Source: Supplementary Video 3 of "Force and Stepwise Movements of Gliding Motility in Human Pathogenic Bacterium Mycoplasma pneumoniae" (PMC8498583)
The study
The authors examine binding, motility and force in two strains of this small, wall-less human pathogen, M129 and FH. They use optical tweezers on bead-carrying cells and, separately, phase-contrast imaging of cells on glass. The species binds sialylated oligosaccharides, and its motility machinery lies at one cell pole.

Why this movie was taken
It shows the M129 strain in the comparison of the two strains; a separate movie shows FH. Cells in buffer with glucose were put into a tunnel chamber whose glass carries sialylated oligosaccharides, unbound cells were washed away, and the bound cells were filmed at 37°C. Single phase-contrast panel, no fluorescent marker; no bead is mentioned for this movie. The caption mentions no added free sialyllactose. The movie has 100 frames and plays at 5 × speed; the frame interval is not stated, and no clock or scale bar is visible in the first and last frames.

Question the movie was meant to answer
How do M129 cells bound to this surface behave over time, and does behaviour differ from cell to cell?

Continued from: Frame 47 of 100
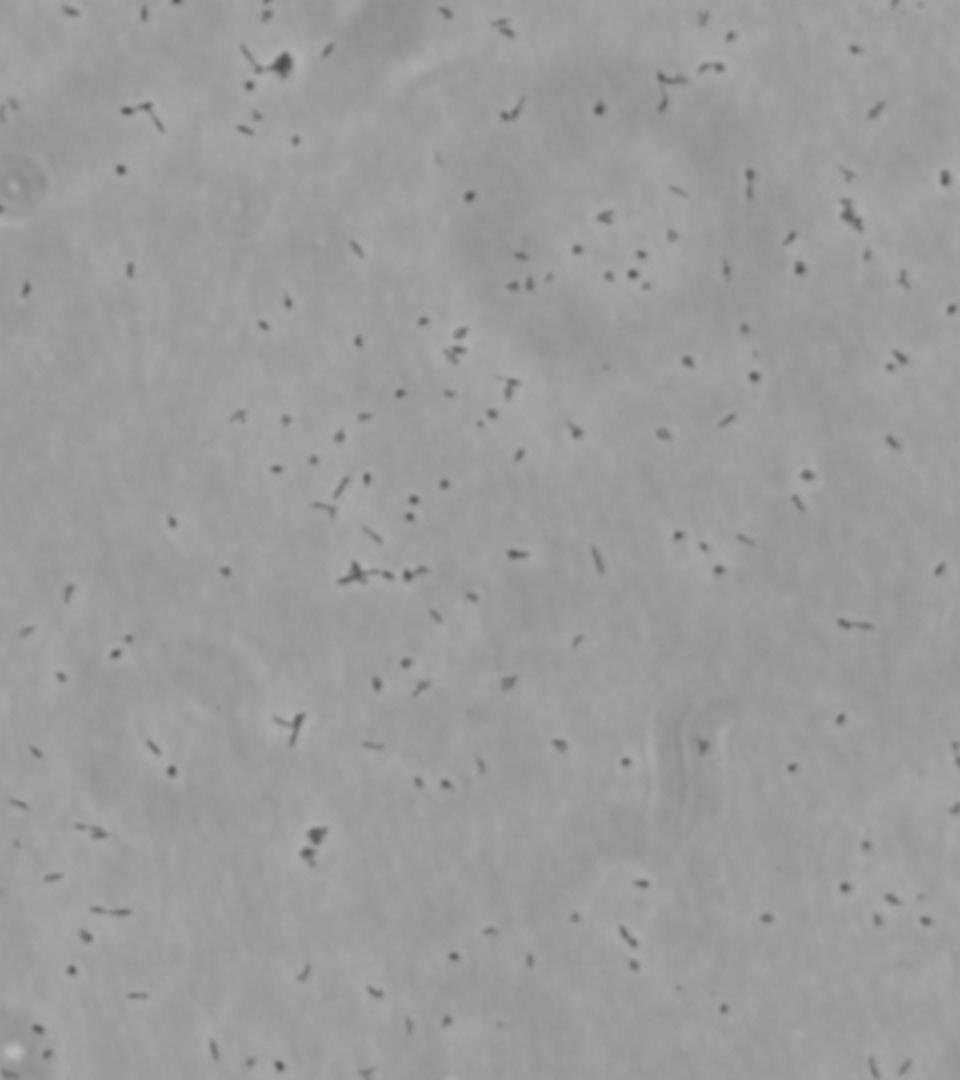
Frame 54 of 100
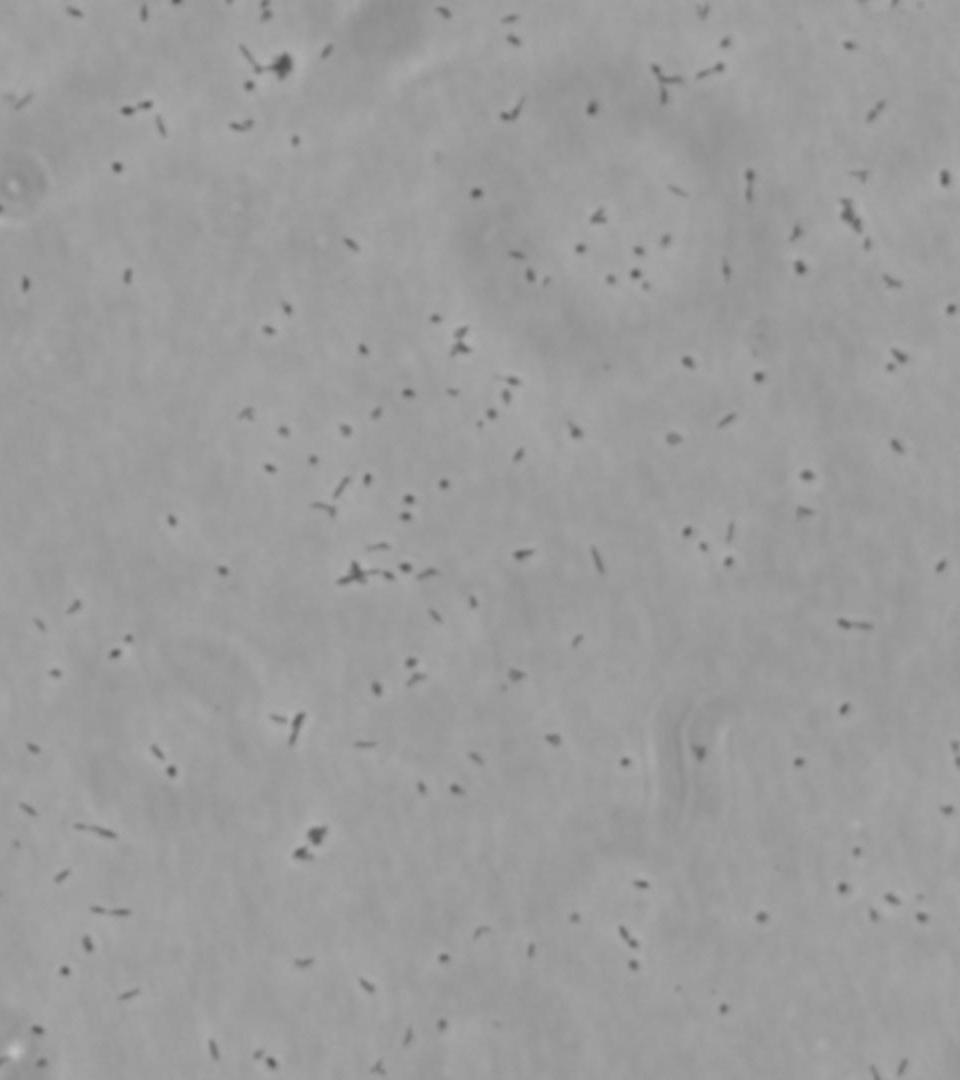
The glass now appears to lose M129 cells as well as capture them. In the ring of scattered cells, one cell beside a neighbour keeps its place at first, then shifts away, blurs and disappears. Another, in open space below the ring, vanishes almost at once. Both probably lifted off when too few adhesins remained attached, although tilting out of focus is possible. They are the late arrivals noted before, so their "capture" was brief.

Pulling continues to open contacts: a T-shaped group below the ring gradually parts, a rod leaves a bent three-cell chain, and the cells at the far end of the large clump's side arm separate. Elsewhere two singles join end to end. The isolated slim rod turns progressively past vertical while travelling most of its own length, and its rear end sweeps much farther than its front, as expected if the leading pole pulls it round a tight curve. The clump's core, the straight chain and several rods still hold, so their retention contrasts with weaker attachment elsewhere.

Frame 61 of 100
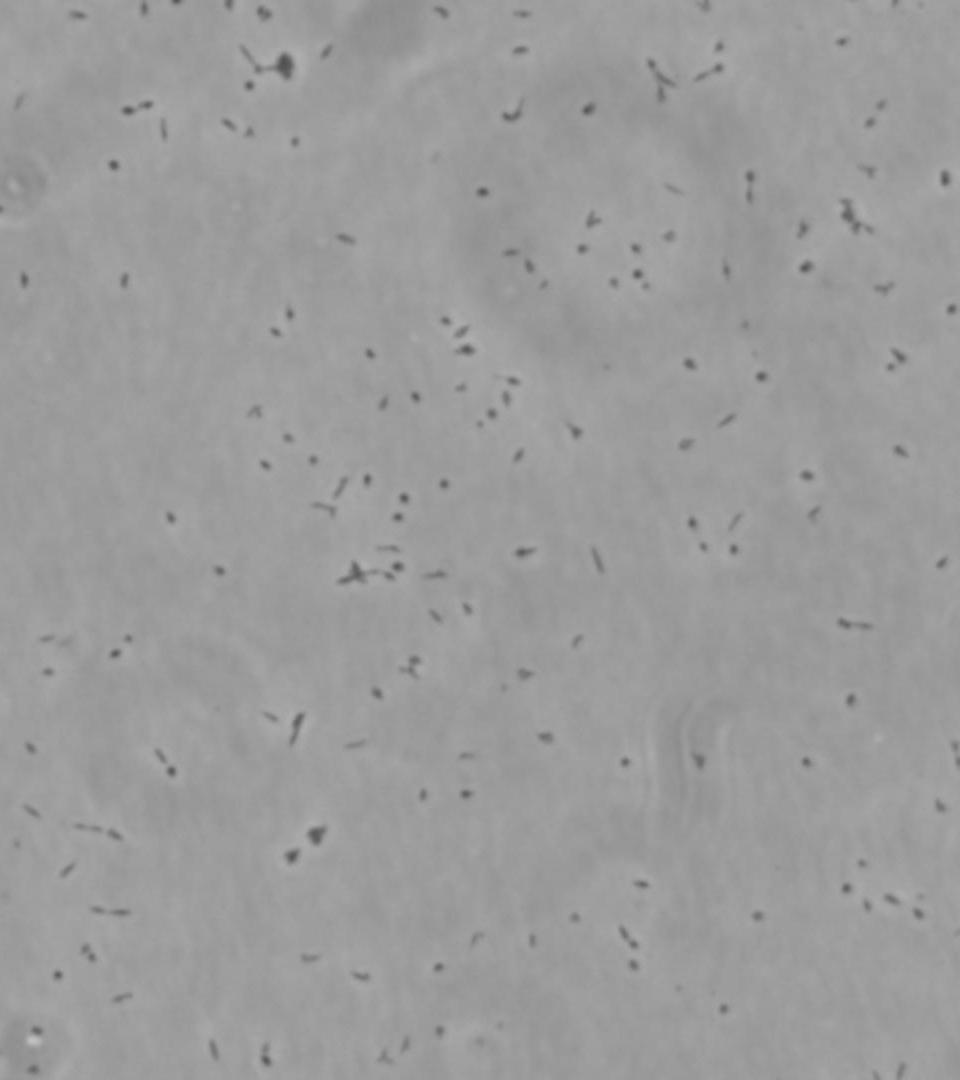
The M129 cells mostly part slowly in this interval, which fits gliding motors working against weak contacts. The small body beside the dense clump draws away over successive frames and becomes more compact, and the side rod of a T-shaped group keeps widening its gap. A bent pair and a slanted pair near opposite edges also come apart. Since both of the first gaps keep growing after contact ends, elastic recoil alone is unlikely; the adhesins are probably still pulling.

Weak attachment shows in two cells. Near one edge, a single suddenly swings toward a neighbour by a body length or so between frames, turning as it goes, and is blurred by the last frame; that is too fast for gliding and suggests it has come loose. Left of the ring, another single wobbles in place, blurs and is gone within two frames, probably a detachment.

At the central clump's side arm, a compact cell closes in while the rod beyond it moves slightly away. The clump's core, the straight chain and several slim rods hold, so the mover–holder contrast lasts well past mid-movie. Position alone still cannot tell tight adhesion from an inactive motor.

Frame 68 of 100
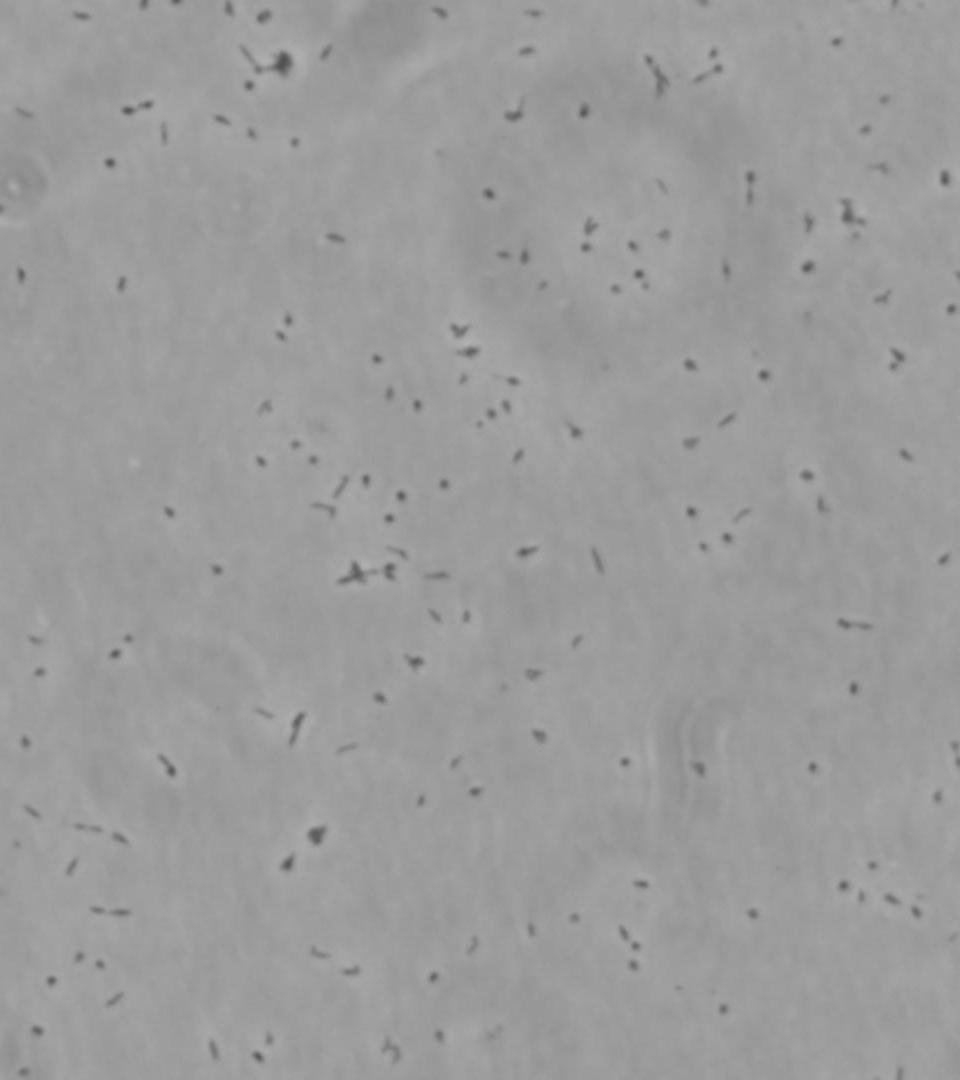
The M129 cells are still making and breaking contacts, as expected if independently gliding cells meet by chance and also pull on partners. Near the ring of scattered cells, two neighbours close into a V by mid-interval and stay that way, and the compact cells on the central clump's side arm merge into one body. Meanwhile, two short pairs near one edge each divide into separate cells. The body leaving the dense clump keeps moving off and lengthens, which fits sustained pulling or a change of tilt.

Some cells are leaving the glass. At the compact clump beside the ring, an outer cell turns, pulls clear and then blurs within a few frames, so losing its neighbours probably left it with too few adhesin bonds. Elsewhere, a blurred body below the ring fades, and another appears nearby and shifts rapidly about. They may be one unbound cell drifting above the glass.

Turning also continues. A short body beneath a dense single turns past vertical to the opposite slant, while the isolated slim rod tilts only slightly and glides about half its length along its own axis.

The clump's core, the straight chain and several rods still hold, so prolonged activity around them has not freed them.

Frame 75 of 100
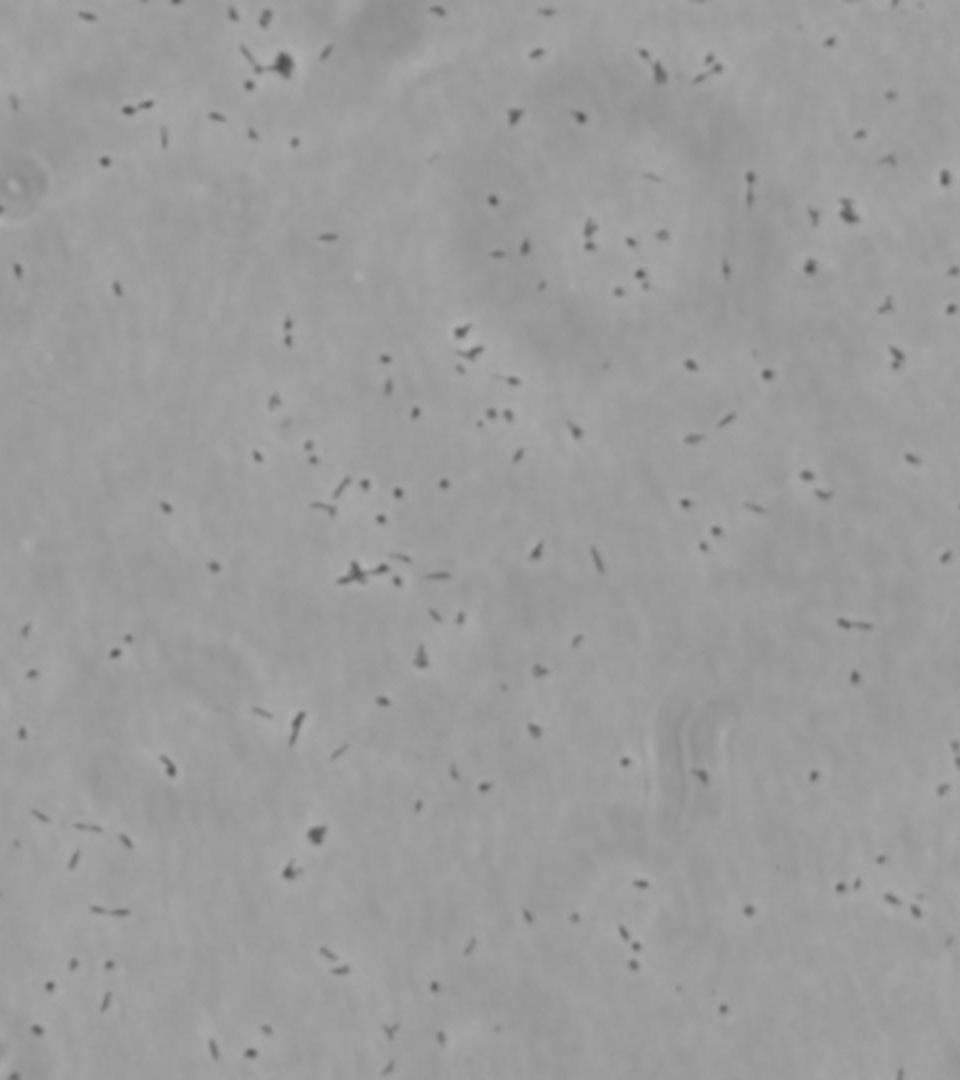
An M129 cell is now lost beside the compact clump next to the ring. A blurred body, probably the cell that has just pulled free there, stands clear of the clump, changes outline over a few frames and disappears, while the clump's own outer arm stays attached and folds inward. Too few adhesin bonds probably remained to hold the loose cell. Left of centre, another blurred cell comes down beside a close pair, touches it for two frames and fades away, so contact with neighbours did not secure it.

Pulling strains contacts without always breaking them. The bent chain near the top edge stretches until only a thin thread seems to join its parts, perhaps a membrane link. On the central clump's side arm the merged body separates: one cell stays joined to the core by a thin strand and the other moves clear, so the merger was a temporary contact. The close pair left of centre meanwhile draws together end to end.

Turning remains common: the isolated slim rod swings through horizontal to the opposite slant while travelling about three-quarters of its length, and a two-part body near the centre swings toward upright. The clump's core, straight chain and several rods still hold.

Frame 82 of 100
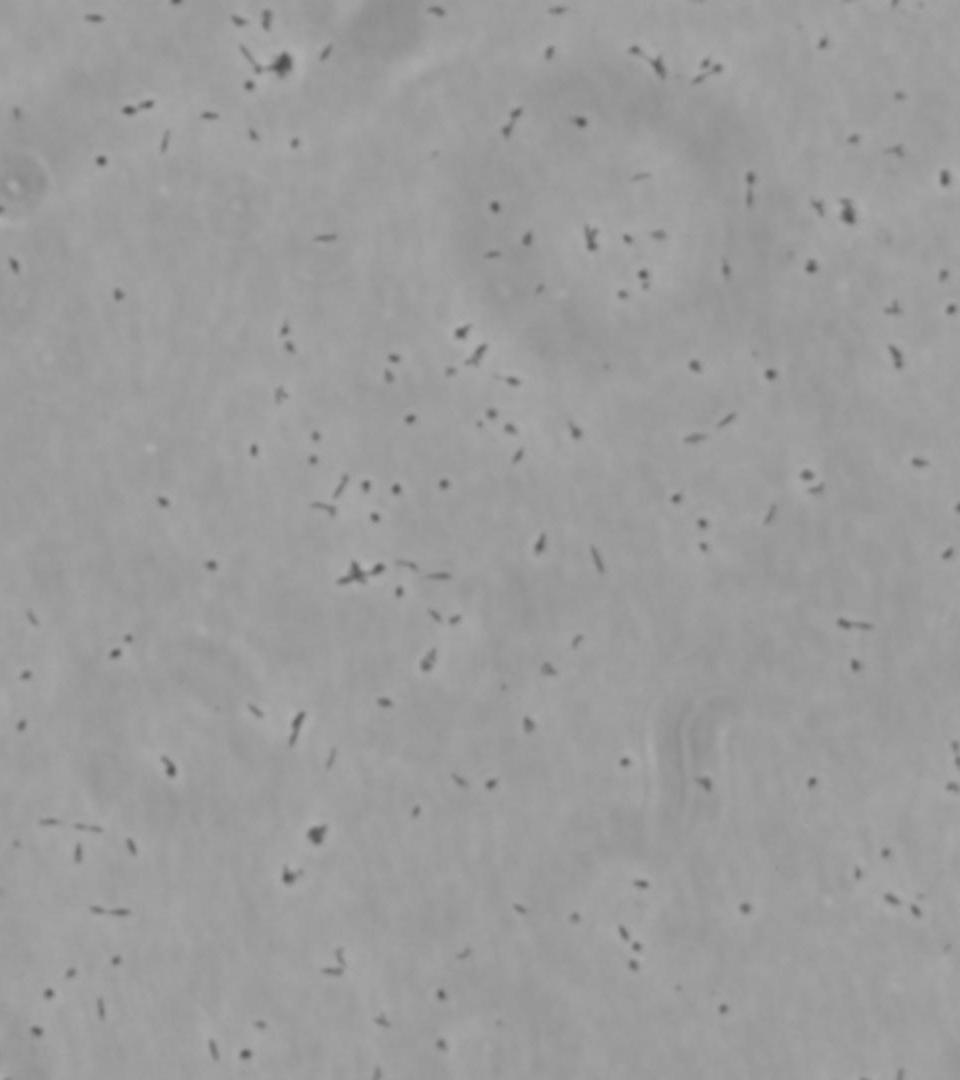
The M129 cells include at least one that turns persistently, and it does so by gliding, not by spinning on a fixed point. The isolated slim rod below the scattered cells steepens frame by frame, passes vertical and reaches the opposite slant, turning through about a right angle while its centre travels most of a body length. Its front end keeps moving forward and its rear swings more than twice as far, so no point of the cell stays anchored. Adhesins at the leading pole are probably pulling along a tightly curved path, and propulsion can therefore work well even when a cell ends up near its starting place.

Linked bodies rearrange too: a compact body at the ring's edge extends into two parts that stay joined by a lengthening narrow link, while the separated cells inside the ring draw into one compact group. Near the bottom edge, two rods come together at an angle. One dense single in another group shifts, blurs and disappears within a few frames, probably by detaching.

The large clump's core, straight chain and several rods still hold, so the mover–holder contrast remains.

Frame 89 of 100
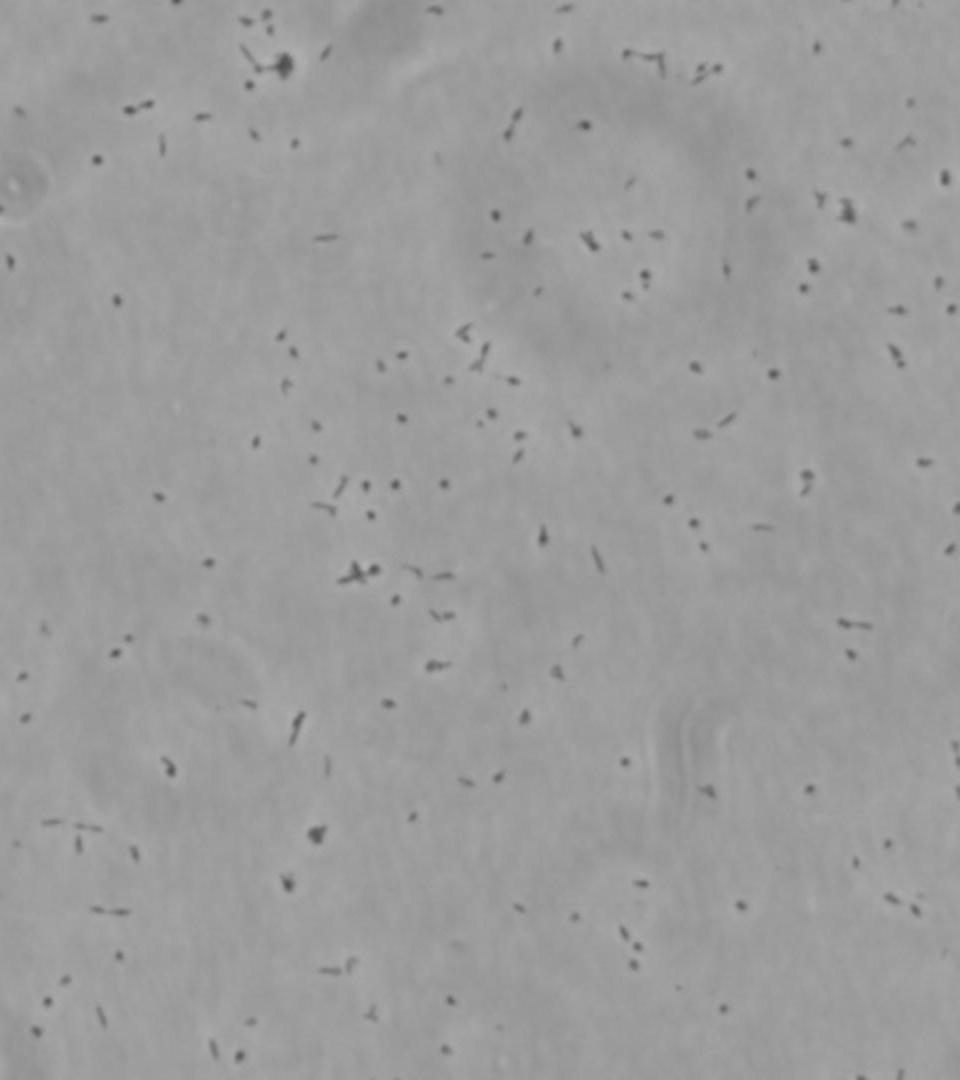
The glass is still capturing M129 cells, and one landing can be followed. A blurred body appears beside a dense single below the clump next to the ring, shifts around its edge over the next frames, then sharpens and stays as a neighbour. It was probably free or loosely tethered until enough adhesins caught sialylated sugars. Other bodies appear late in open space but jump most of a body length between frames, so they are not yet held. One cell near the bottom shortens, blurs and is nearly gone, probably lifting off, so exchange with the buffer seems to run both ways.

The circling slim rod flattens progressively to horizontal, turning in the same sense as before and travelling most of its own length. This strengthens the case for sustained gliding on a tight curve behind one leading pole.

At the ring's edge, the lower partner of a two-part body tilts and then pulls clear, whereas two short rods near the large clump join end to end. The clump's core and several isolated rods still hold.

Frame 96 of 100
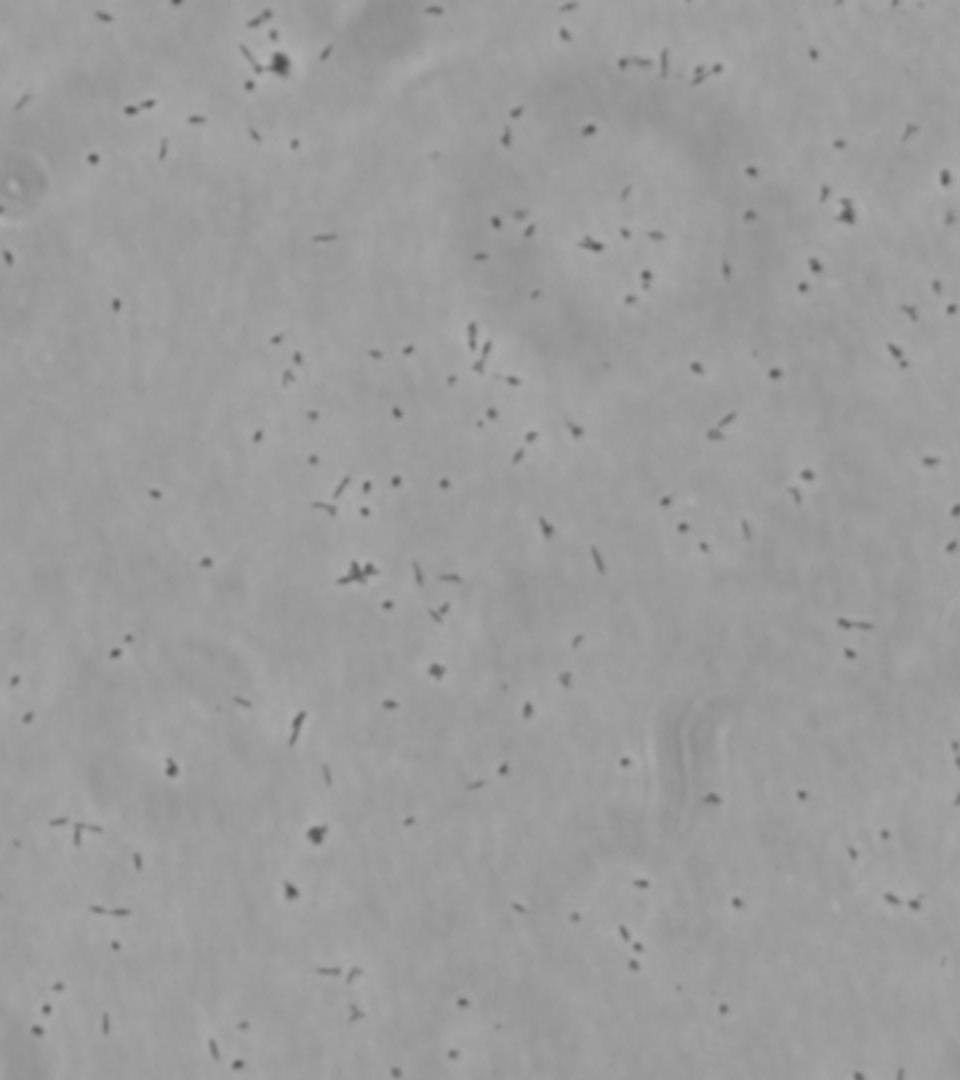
The M129 cells keep testing their contacts, and one new join proves brief: the two short rods that met near the large clump part as one swings nearly upright. At the ring's edge, the lower partner that had pulled clear widens its gap frame by frame. This favours continued pulling by its adhesins over a single recoil. An elongated pair and the bent chain near the top edge also divide, while two neighbours nearby join.

The circling slim rod passes horizontal and steepens almost to vertical without reversing, again travelling most of a body length with its rear swinging wide, so its tight curved gliding continues across successive intervals.

Loosely held cells come and go. A blurred body slides roughly two body lengths early, then stays below a dense single, perhaps caught by a few bonds. Left of centre, one of the jumping visitors shifts about, sharpens for two frames and vanishes, so it never became firmly bound. Another cell appears late between two ring cells without a visible approach.

The clump's core, straight chain and several rods still hold, so the mover–holder difference lasts nearly to the end.

